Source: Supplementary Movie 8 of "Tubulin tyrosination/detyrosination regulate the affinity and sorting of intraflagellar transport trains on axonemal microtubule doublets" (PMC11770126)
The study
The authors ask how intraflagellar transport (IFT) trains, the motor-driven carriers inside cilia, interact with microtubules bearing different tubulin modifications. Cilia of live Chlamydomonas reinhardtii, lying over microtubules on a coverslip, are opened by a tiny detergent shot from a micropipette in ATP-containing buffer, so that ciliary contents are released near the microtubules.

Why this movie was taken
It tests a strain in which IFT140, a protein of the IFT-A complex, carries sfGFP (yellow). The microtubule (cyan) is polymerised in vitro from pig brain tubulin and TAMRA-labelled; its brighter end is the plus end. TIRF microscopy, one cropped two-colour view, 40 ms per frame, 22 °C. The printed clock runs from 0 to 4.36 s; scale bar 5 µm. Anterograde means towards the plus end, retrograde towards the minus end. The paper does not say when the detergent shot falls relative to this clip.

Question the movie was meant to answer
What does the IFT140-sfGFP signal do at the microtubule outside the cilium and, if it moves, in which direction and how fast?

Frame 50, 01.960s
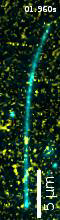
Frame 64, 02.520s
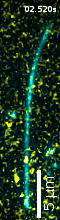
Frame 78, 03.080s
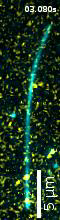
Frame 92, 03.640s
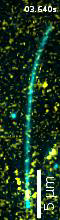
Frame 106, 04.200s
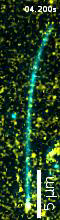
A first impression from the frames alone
One IFT140 patch runs toward the plus end at a nearly constant ~3.3 µm/s, a speed closer to retrograde than to anterograde IFT. Seen: between about 2.08 and 3.60 s the patch covers about 5 µm on the lattice with no clear pause or reversal and stays compact. Known: my notes cite about 2.1 µm/s for anterograde IFT in intact cilia and 1.62 µm/s for purified kinesin-2, and retrograde IFT is faster than anterograde. Inference: kinesin-2 freed from the membrane, cargo and crowding may be faster here. Residual flow could help it along. A wrong polarity call on this single microtubule would turn the run into dynein-driven transport at its usual speed. The brighter end is the stated plus end, so polarity error is the less likely reading but worth closing off.

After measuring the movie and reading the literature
One unusually fast plus-end IFT train outside cilium
One ciliary transport train (1 of 1 in this movie) freed onto a bare microtubule runs towards the end marked 'plus' at about 3.3 µm per second by the movie's scale bar, or 2.7 by the pixel size in the Methods, at the fast edge of what the authors plot for that direction and typical of the opposite one; which motor drives it was not tested.

What cannot be tested comes first: which motor drives the train, the polarity by a second marker, and the true pixel size. All rests on one train on one microtubule.

The run itself is real. An IFT140 patch follows the microtubule from 12.6 to 17.5 µm between frames 53 and 91 without pause or reversal, at 3.25-3.31 µm/s by the printed bar. A line search free of tracking agrees and finds nothing like it beside the lattice. Drift adds about 0.06 µm/s. Off-lattice yellow signal shows no bulk movement, though one blob creeps about 0.2 µm/s the same way. The steady speed belongs to the chosen window: about 2.3 µm/s just before and 1.9 after.

Is this too fast for anterograde transport? In the paper's plots IFT140 anterograde trains (n=23) have a median near 1.2 and a maximum near 3.1 µm/s; retrograde ones (n=73) a median near 3.0. The run sits at the edge of one class and the middle of the other. It outpaces 7 of 7 trains that I tracked in Movies 4 and 9. Purified kinesin-II moves at 1.62, and a FLA10-only chimera averages 2.60 in cilia.

Two points limit the reading. The bar implies 0.104 µm per pixel, while Methods state 0.086 and Movies 4 and 9 agree with Methods; then the speed is 2.7 µm/s. Movie 10, at about 0.105, leaves another optical setting possible. And the plus-end mark is weak, 1.66 times the rest against 2.16 in Movie 9 and at least 3.2 in Movie 4. Against a polarity error, that end is the brightest part in 110 of 110 frames, including all 60 before the train comes near. That test made me lower the miscalled-polarity reading to about 30% and favour kinesin-2 at about 65%. The error rate I assumed for marking (5%) is not measured; the method is known to be imperfect.

The authors show this same run as anterograde in Fig. S8A without stating its speed, and their distribution nearly contains it. I found no comment on the fast tail in the passages read. So the event is in the paper and mostly ordinary. What remains is a check on their own data: does speed in the anterograde class rise as the end mark gets weaker?

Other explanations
1. Miscalled polarity, an ordinary dynein-driven retrograde train: about 30% (lowered from my first draft after). For: weak mark, 1.66x against 2.16 and >=3.2, where S7A shows a long, very bright segment; 76% of IFT140 trains are retrograde (n=96), median about 3.0 against about 1.2; a protocol paper says near-100% correct NEM labelling is difficult. With an assumed 5% error rate and densities read by eye, my rough Bayes estimate was about 40%. Against: 110/110 frames, and end/other contrast 1.20 is no lower than Movie 4's 1.22, though crossings affect that one.
2. Residual flow: <3%. Frame-to-frame correlation of yellow signal off the MT peaks at zero shift in both halves of the field, lower at the shift expected for 3.3 µm/s; ejected dye in Fig. S6 fades in under about 1 s. Against this: the right-hand blob shifts about 2.7 px over the run (about 0.2 µm/s, same direction) and two small spots jitter by 4 px or so. Frames 23-35 could still be flow-affected.
3. Scale bar wrong, true speed about 2.7: a modifier of either reading, roughly 40%. For: Methods, Movies 4 and 9. Against: Fig. S8A bars give about 3.2, Movie 10 has about 0.105 µm/px.
4. Drift, noise or tracking artefact: <2%.

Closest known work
PMC11770126 (source, opened) is nearest: same run, marked anterograde, and its population. Left as new: only the measured speed of this run, its place at the class edge, and the weak mark and scale mismatch.
PMC7652414 (opened): purified CrKinesin-II 1.62±0.23 µm/s; in vivo anterograde 2.10±0.21, FLA10/FLA10 2.60±0.19, retrograde 3.59±0.42. Same motor; single molecules or intact cilia.
PMC5662288 (opened): anterograde 2.1±0.4, retrograde 3.0±0.7 µm/s (80 trains each); gating set so that <1% of anterograde trains beat 3.0 µm/s. Intact cilia.
PMC3679542 (opened): multi-motor trains, drag on membrane-coupled beads; no bare-microtubule train speed in the passages read.
PMC11588424 (opened): limits of NEM polarity marking; no IFT.

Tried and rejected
Field drift, repeated frames, moving background beside the MT and bulk flow as source of the speed. The idea that the end only looks bright because of the train: rejected, bright in 60/60 frames before it arrives. Pixel size from MT width and noise grain: inconclusive. Frame time other than 40 ms from Fig. S8A's 0.57 s steps: dropped, kymograph length agrees with about 40 ms.

